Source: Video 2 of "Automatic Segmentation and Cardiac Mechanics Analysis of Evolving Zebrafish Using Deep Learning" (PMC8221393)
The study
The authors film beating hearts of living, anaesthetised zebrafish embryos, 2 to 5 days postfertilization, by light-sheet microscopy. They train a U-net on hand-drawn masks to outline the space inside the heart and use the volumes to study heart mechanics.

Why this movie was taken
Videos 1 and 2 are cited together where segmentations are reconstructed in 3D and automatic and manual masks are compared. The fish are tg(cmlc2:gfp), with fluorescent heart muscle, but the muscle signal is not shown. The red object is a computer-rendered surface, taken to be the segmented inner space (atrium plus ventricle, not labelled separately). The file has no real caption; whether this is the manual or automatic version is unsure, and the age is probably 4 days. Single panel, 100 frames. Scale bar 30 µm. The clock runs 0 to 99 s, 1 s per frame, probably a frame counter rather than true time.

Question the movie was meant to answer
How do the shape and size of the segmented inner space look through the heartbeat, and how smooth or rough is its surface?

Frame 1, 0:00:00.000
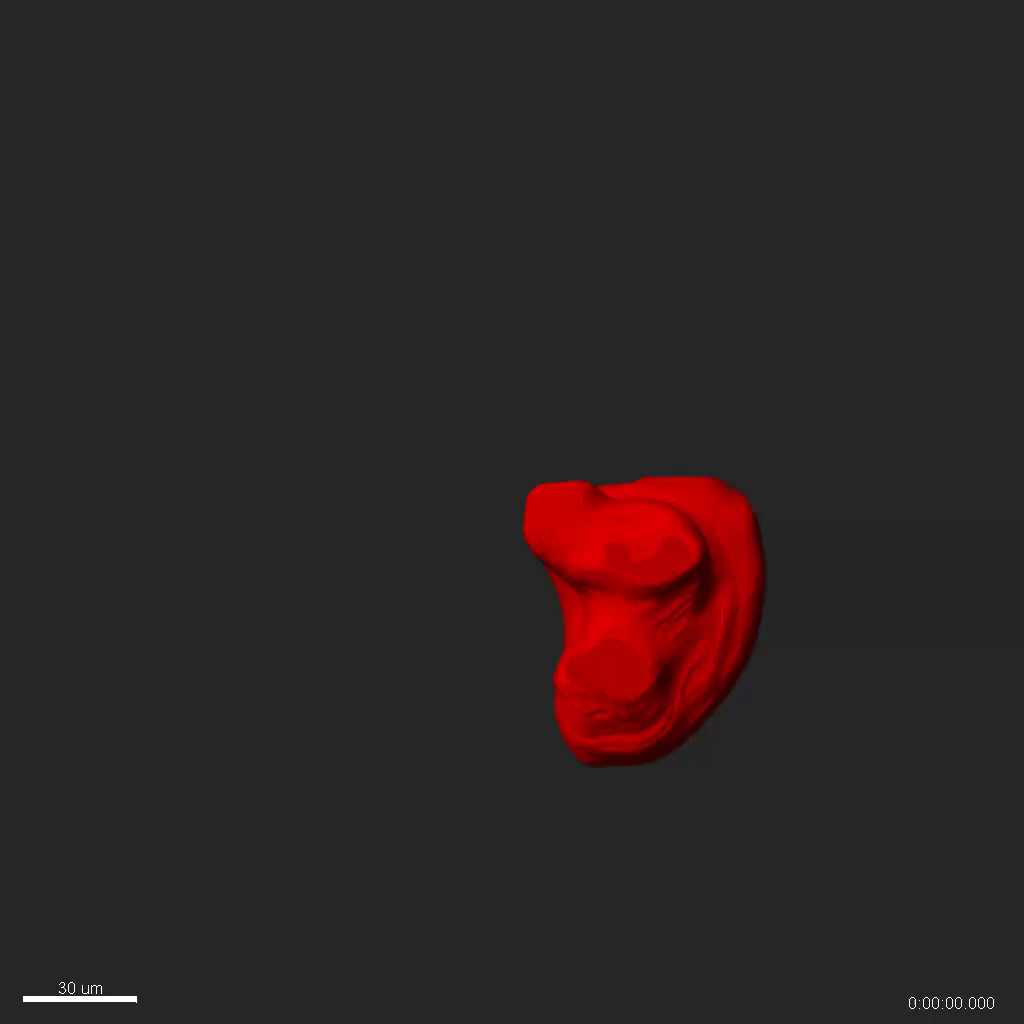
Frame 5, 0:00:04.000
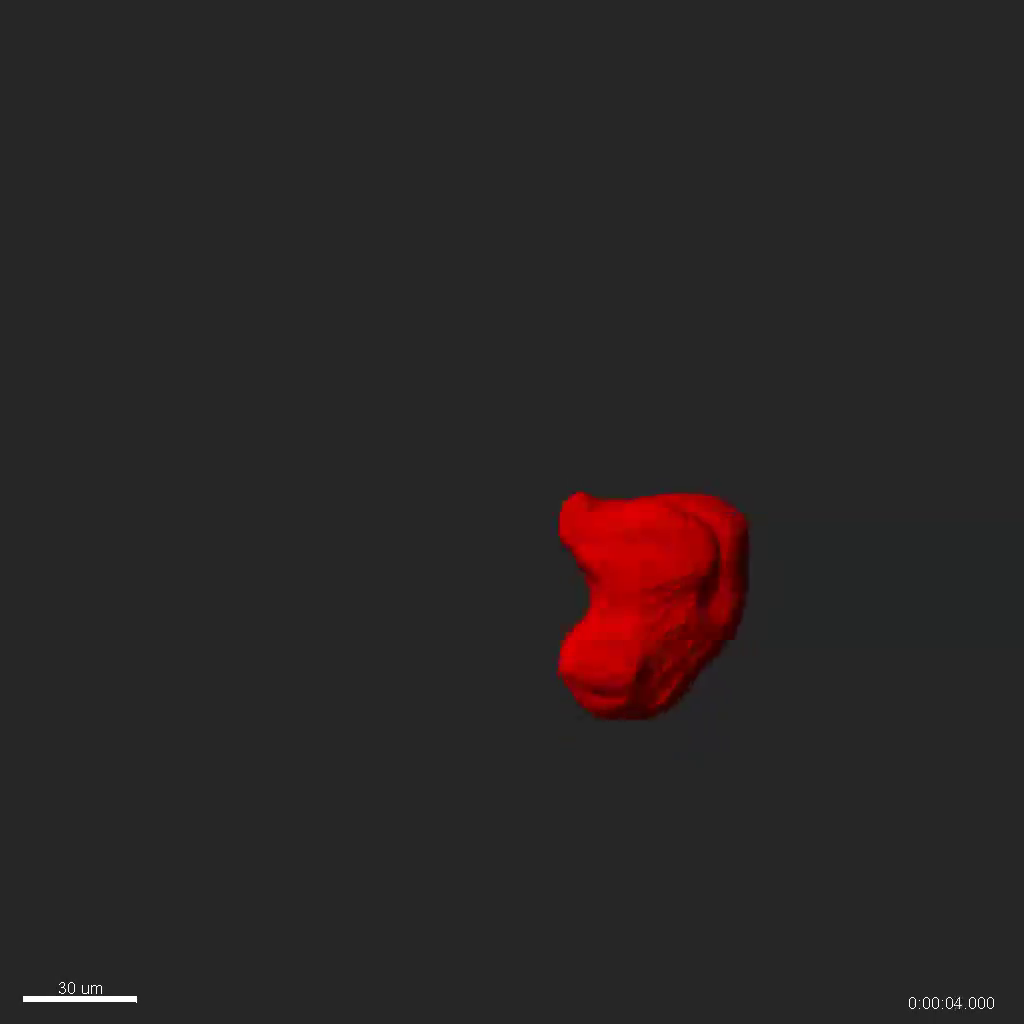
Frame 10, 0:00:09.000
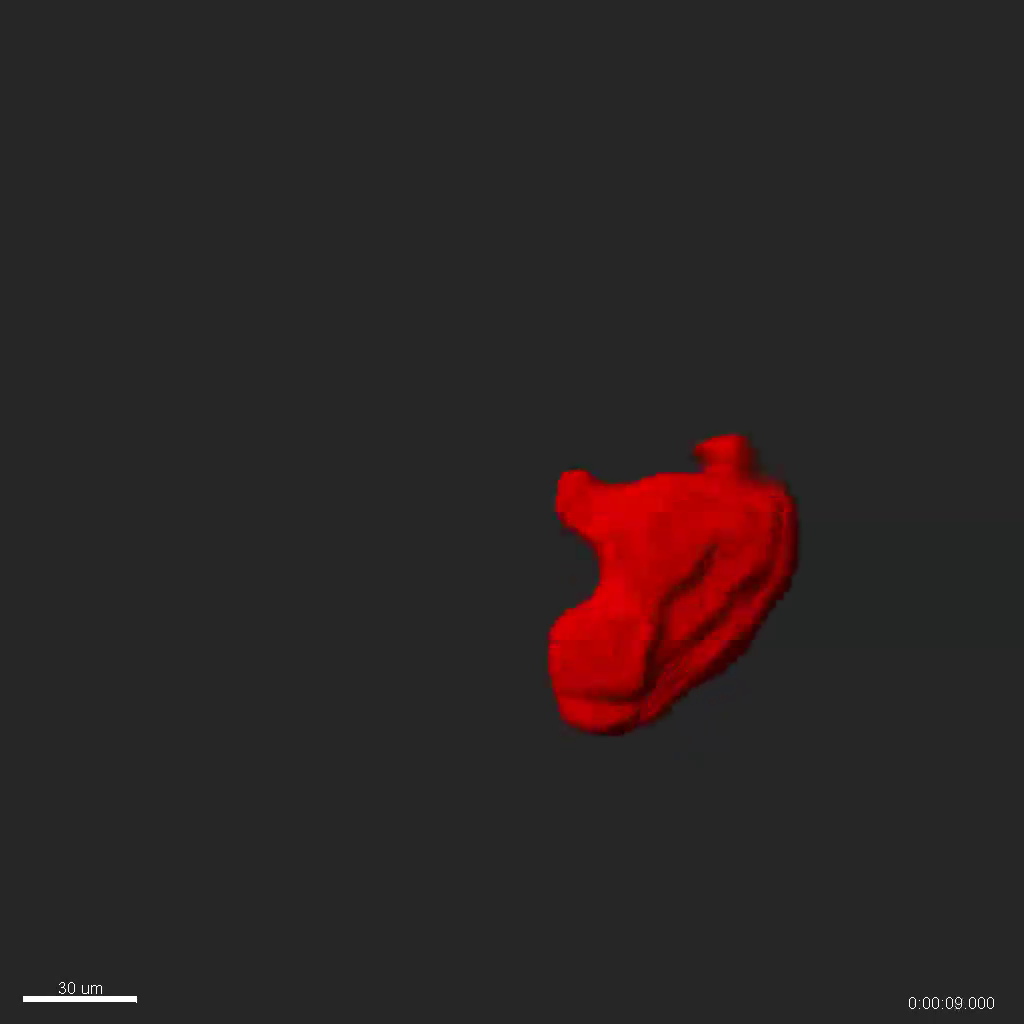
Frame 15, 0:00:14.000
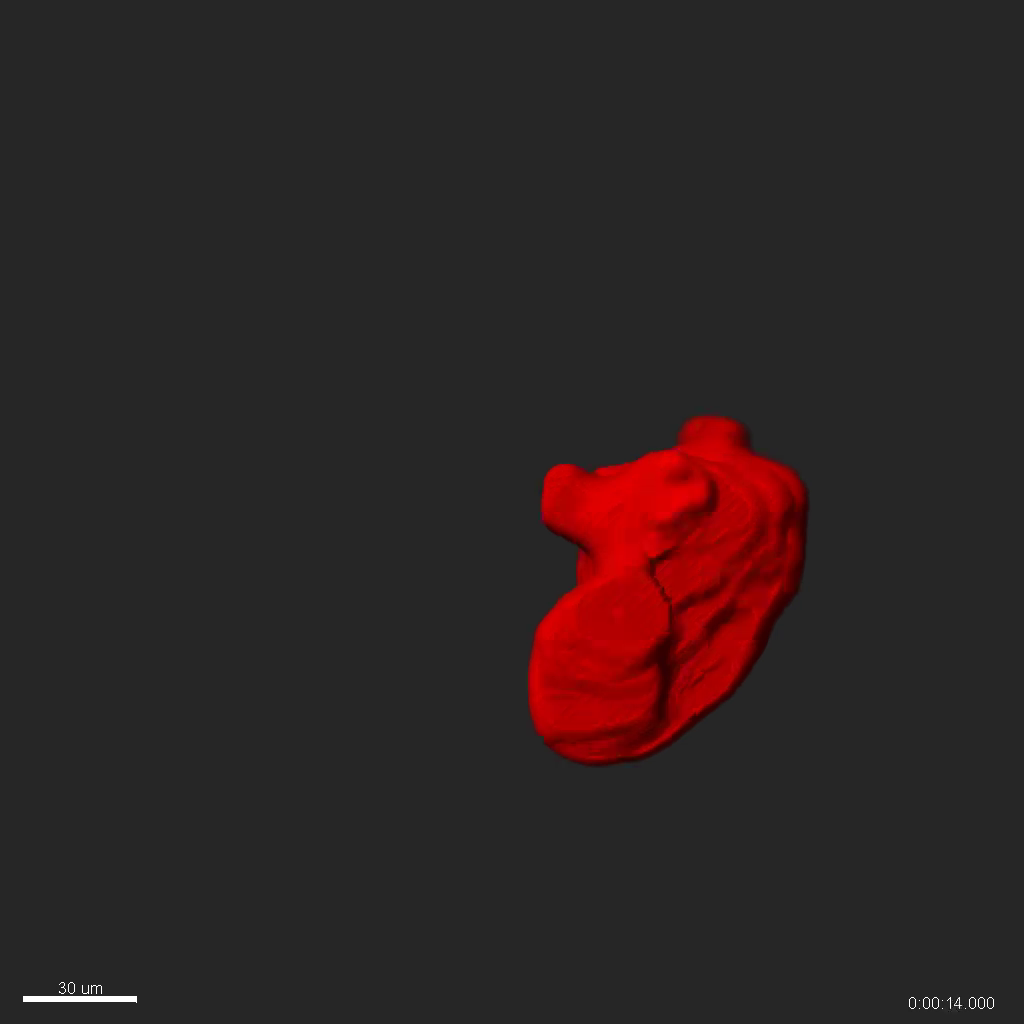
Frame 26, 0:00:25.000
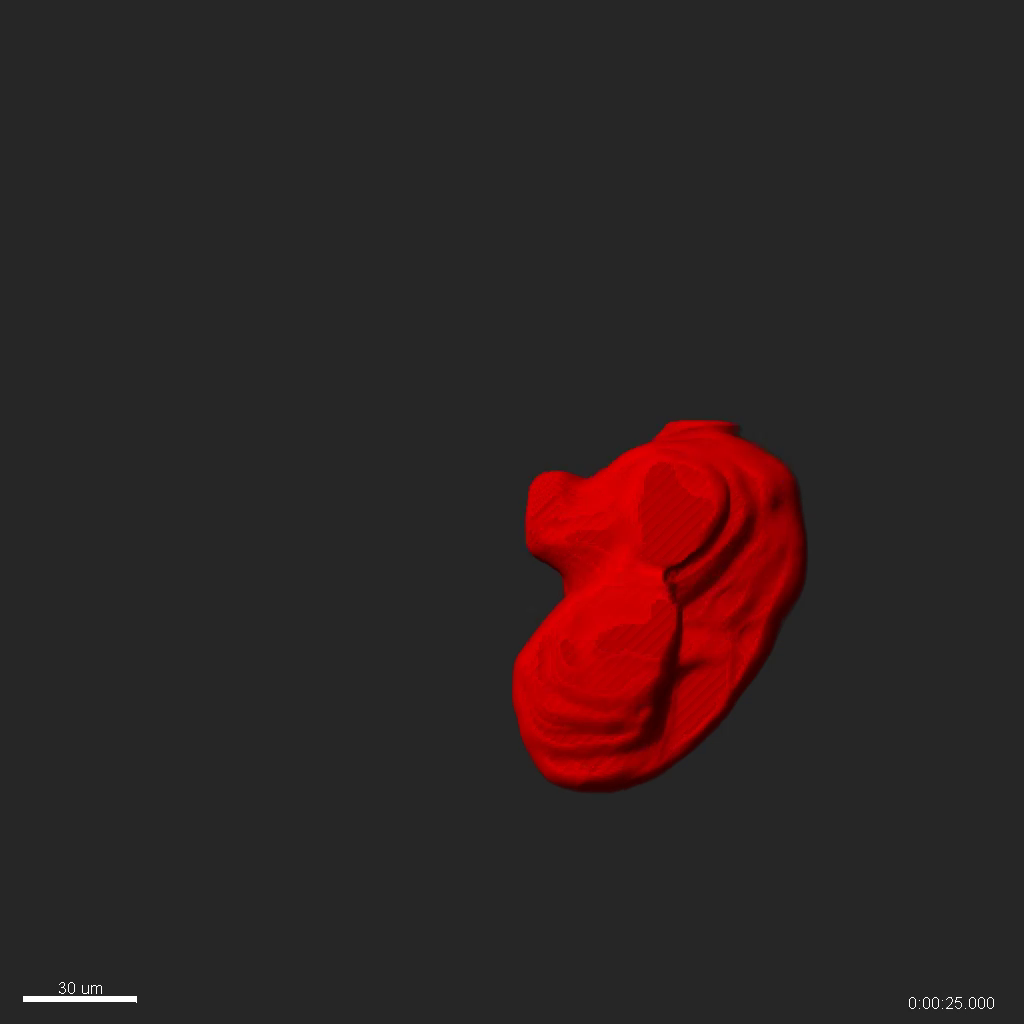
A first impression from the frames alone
The ventricle refills through different shapes from those it empties through. At intermediate sizes the emptying cavity is upright and crescent-backed, with two front lobes and little concavity on the inner side (frames 1, 34, 66-69). The refilling cavity is slanted, deeply notched on the inner side and crossed by oblique clefts (frames 10, 43-44, 77-78). The difference recurs in every beat, so size alone does not set shape. Inference: regional relaxation differs from contraction, or the ventricle twists and recoils or tilts bodily. A rigid tilt could mimic it in one view, and segmentation errors that depend on phase could add to it. This may be the most informative mechanical feature of the movie, and volume alone would miss it.

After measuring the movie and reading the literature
Heart's atrium empties and refills through different shapes
In one 4-day zebrafish heart, the atrium (not the ventricle, as first noted) passes through upright outlines while emptying and slanted, notched ones while refilling at the same apparent size in every beat filmed; a tilt explains much of this and a late-refilling side next to the ventricle probably adds to it, but the cause was not tested.

What is not settled comes first: tilt and regional timing were not separated. That needs edge timing after removing rotation, or 3D masks; the first was not run and the second are not supplied.

The first reader saw a real pattern in the wrong chamber. The object is the atrium after the authors' splitting step: it is the right-hand chamber of Video 1 and the atrium of Figs 2A, 4A and 5A, its time course resembles the published 4-day atrial curve, and it fills as the Video 3 chamber empties (r = -0.91).

The pattern holds in this one heart. At equal projected area the outline is 11 to 35 degrees more upright when emptying, in every limb measured (3 refillings, 2 complete emptyings and 2 partial). All 39 opposite-phase pairs at 45-65k pixels overlap less (0.73-0.82) than same-phase pairs from different beats (0.89-0.97). The inner notch differs at middle sizes only and vanishes when the chamber is nearly full.

Tilt explains much of it. One rotation of 14-22 degrees at 55-65k pixels recovers roughly half or more of the mismatch; all 39 pairs still fall below repeats, some narrowly. In Video 1, where chambers are not split, the loop recurs but is smaller (about -13 against -26 degrees). There, rotation leaves no residual near 60k pixels (4 of 4 pairs) but does near 50k (4 of 4). The Video 3 chamber has a loop as well (3 of 3 beats), which fits rocking of the whole heart.

The rest may be regional. The side facing the atrioventricular canal refills last, 10-14 frames after the upper-right end, in 3 of 3 refillings, and empties 3-5 frames after it in 2 of 2. But the lower-left edge also leads and the bottom edge also lags, which is what rotating an elongated body would give. A clean inflow-to-canal wave is therefore not shown. That the upper right is the inlet, and that the ventricle pulls on the atrium, are inferences; muscle activity was not measured.

An inflow-to-canal order would be ordinary here. Calcium mapping shows activation starting at the inflow and slowing in the canal, and peristaltic atrial motion is described at early stages. The source paper plots volumes and rates but not matched-size shape, angle or regional timing. What is left as new is a repeatable shape loop in one atrial cavity from one viewpoint, with possible shared segmentation error. Interest is low to moderate.

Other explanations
1. Rigid tilt or whole-heart rocking alone, about 0.22. For: one rotation of 14-22 deg lifts main-movie IoU at 55-65k from about 0.79 to 0.87-0.89, roughly half or more of the gap to replicates; in Video 1, 14 deg brings 4 of 4 pairs near 60k to 0.906-0.939, against replicates of 0.922-0.927, i.e. no residual; the lag pattern is rotation-like; Video 3 has a loop too. Against: in-plane rotation leaves residuals at small sizes in both movies and cannot change solidity. Out-of-plane rotation could do both and is not excluded.
2. Phase-dependent chamber splitting as sole cause, about 0.04. Against: Video 1 masks are unsplit, though I had to cut the neck myself, and the smaller loop there may mean the AV stub contributes to the main-movie residual.
3. Segmentation, clipping, synchronisation or rendering artefact, about 0.07. For: straight field-edge cuts in Video 1, flat caps and terraces. Against: it recurs in 3 beats and two movies; but these share raw data and training labels, so a common error is possible.
4. Ventricular twist and recoil, as first suggested: rejected here as worded, since the object is the atrium.
5. Active atrial twist: about 0.02, untestable without surface markers.

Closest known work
Nearest, PMC5747520 (opened, passages read): light-sheet calcium mapping of uncoupled zebrafish hearts; activation from an inflow pacemaker ring, peristalsis-compatible at 36 hpf, fast within chambers and slow in the AV canal by 52 hpf. Same: inflow-to-AV order. Differs: electrical, no moving wall. Its fast atrial spread at 52 hpf does not by itself predict a 0.1 s atrial edge lag.
PMC3751826 (opened, passages): peristaltic atrial motion from inflow tract to AV canal described at 20-30 hpf; 2D flow models up to 110-120 hpf. No matched-size shape comparison.
PMC10283270 (opened, passages): 4D nuclear tracking, largest displacement in an atrial cell; three representative cells, no emptying-refilling shape comparison in the passages.
PMC6889516 (opened, passages): chick HH25 boundary tracking, regionally uneven atrial contraction.
PMC2773122, PMC9203006: opened, passages; AV and trabecular flow, not shape.
PMC8284633: search listing only.
Left as new: the repeatable matched-area shape loop of the atrial cavity, and its late AV-side refilling, in one heart.

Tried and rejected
Ventricle identity: rejected. Noise: rejected. Splitting as sole cause: rejected by Video 1. In-plane tilt as sole cause: leaves a residual in the main movie, but none in Video 1 near 60k, so not fully rejected. A clean inflow-to-AV wave: not established, because of the rotation-like lag pattern. Not run: edge timing after removing rotation; matched volume instead of area; 3D meshes (not supplied). First Video 1 script gave no output, rerun as a check. Seven literature searches found no matched-size atrial loop; absence in these searches is weak evidence. Video 4 not measured for shape.

